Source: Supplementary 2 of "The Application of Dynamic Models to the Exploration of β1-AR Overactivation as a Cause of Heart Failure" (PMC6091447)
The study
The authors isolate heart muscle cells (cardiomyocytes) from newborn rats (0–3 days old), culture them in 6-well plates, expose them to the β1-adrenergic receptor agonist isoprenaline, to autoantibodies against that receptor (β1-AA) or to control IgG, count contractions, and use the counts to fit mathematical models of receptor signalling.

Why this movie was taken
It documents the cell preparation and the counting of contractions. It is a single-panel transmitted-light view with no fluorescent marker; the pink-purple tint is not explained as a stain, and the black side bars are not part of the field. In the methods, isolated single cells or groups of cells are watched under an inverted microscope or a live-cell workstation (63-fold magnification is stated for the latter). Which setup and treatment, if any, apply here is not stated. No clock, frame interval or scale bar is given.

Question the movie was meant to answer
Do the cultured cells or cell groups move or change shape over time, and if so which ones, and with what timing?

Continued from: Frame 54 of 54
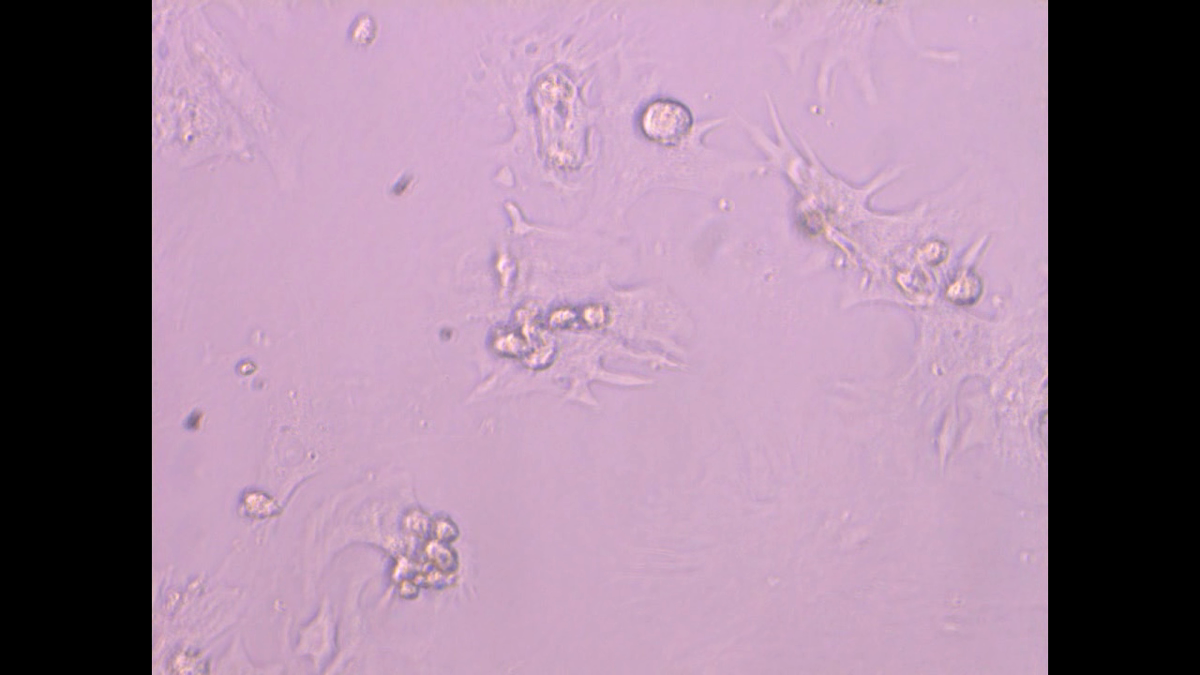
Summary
Newborn rat cardiomyocytes usually beat when depolarisation admits calcium, stored calcium follows, and sarcomeres shorten; calcium removal then lets the cell recoil. The movie shows small, reversible movements consistent with this cycle, but not calcium or sarcomeres. The 54 frames hold only eleven different pictures, first shown at frames 1, 7, 12, 17, 22, 27, 32, 37, 41, 46 and 51; the frames between repeat them, so apparent holds are not contraction or rest times. The central cluster's rounded cells moved toward the anchored process tips of the spread cell beside them at 7, 32 and 46, with only the pair nearest the tips doing so at 17 and 51. They moved back clearly at 27 and 41, to nearly the same place and close to frame 1, as an elastic return would predict; they moved back partly at 12 and slightly at 37, and at 22 only the pair went back. Single steps reached about an eighth of the large round cell's width. The branched group moved inward clearly at 17, 32 and 46 and outward at 22, 37 and 51, with smaller shifts at 7 and 12. The large round cell moved at every step, less far. A flat granular sheet beside the branched group and a granular patch at the field edge beyond the lower clump also moved back and forth. The lower clump stayed mostly still. No group visibly crawled away or remodelled its outline.

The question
Partly answered. Several cell groups do move and slightly change shape. The central cluster is clearest (compare frames 1, 7, 17, 27, 32, 41 and 51), followed by the branched group (17, 22, 32, 37, 46 and 51), the granular patch at the field edge (7, 12, 27, 32, 41 and 46) and the large round cell (largest at 46 and 51). The lower clump shifted clearly only at 17 and back at 22. Several isolated cells, small particles and the process tips stayed fixed, excluding stage drift. Repeated reversal makes beating the best explanation, though slow traction changes remain possible. Timing is not answered: new pictures come only every four to six frames, without a known frame interval, so whole beats could pass between them. Beat rate, synchrony and β1-receptor effects cannot be read.

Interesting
The central cluster deforms internally: its two ends separate strongly at 17 and 51, when only the pair near the tips moves, and approach at 22 and 46. The spread cell may shorten unevenly, or some rounded cells may contract themselves. I am confident of the deformation, unsure of its source. Fast calcium imaging with a sarcomere label, such as α-actinin, would separate contractile cells from passengers.

The central cluster and branched group are often drawn in together, most clearly at 32, but end out of step at 51–54; the granular patch at the field edge shows no such match with the cluster, sitting outward when the cluster is drawn in at 7 and when it is relaxed at 27 and 41. Loose coupling of some islands through flat cells, or independent rhythms sampled coarsely, could explain this. The faint ridges between the two groups scarcely move. With eleven pictures, confidence is low. Two-site calcium recording before and after gap-junction block, or after cutting the intervening cells, would test it.

The lower clump hardly moves although it resembles other rounded clumps. It may contain non-beating, dying or loosely attached cells, or be caught contracting only once because beats fell between pictures. I am fairly sure it moves least of the moving groups, not of the cause. Pacing with calcium imaging, then viability and troponin staining, would distinguish these.

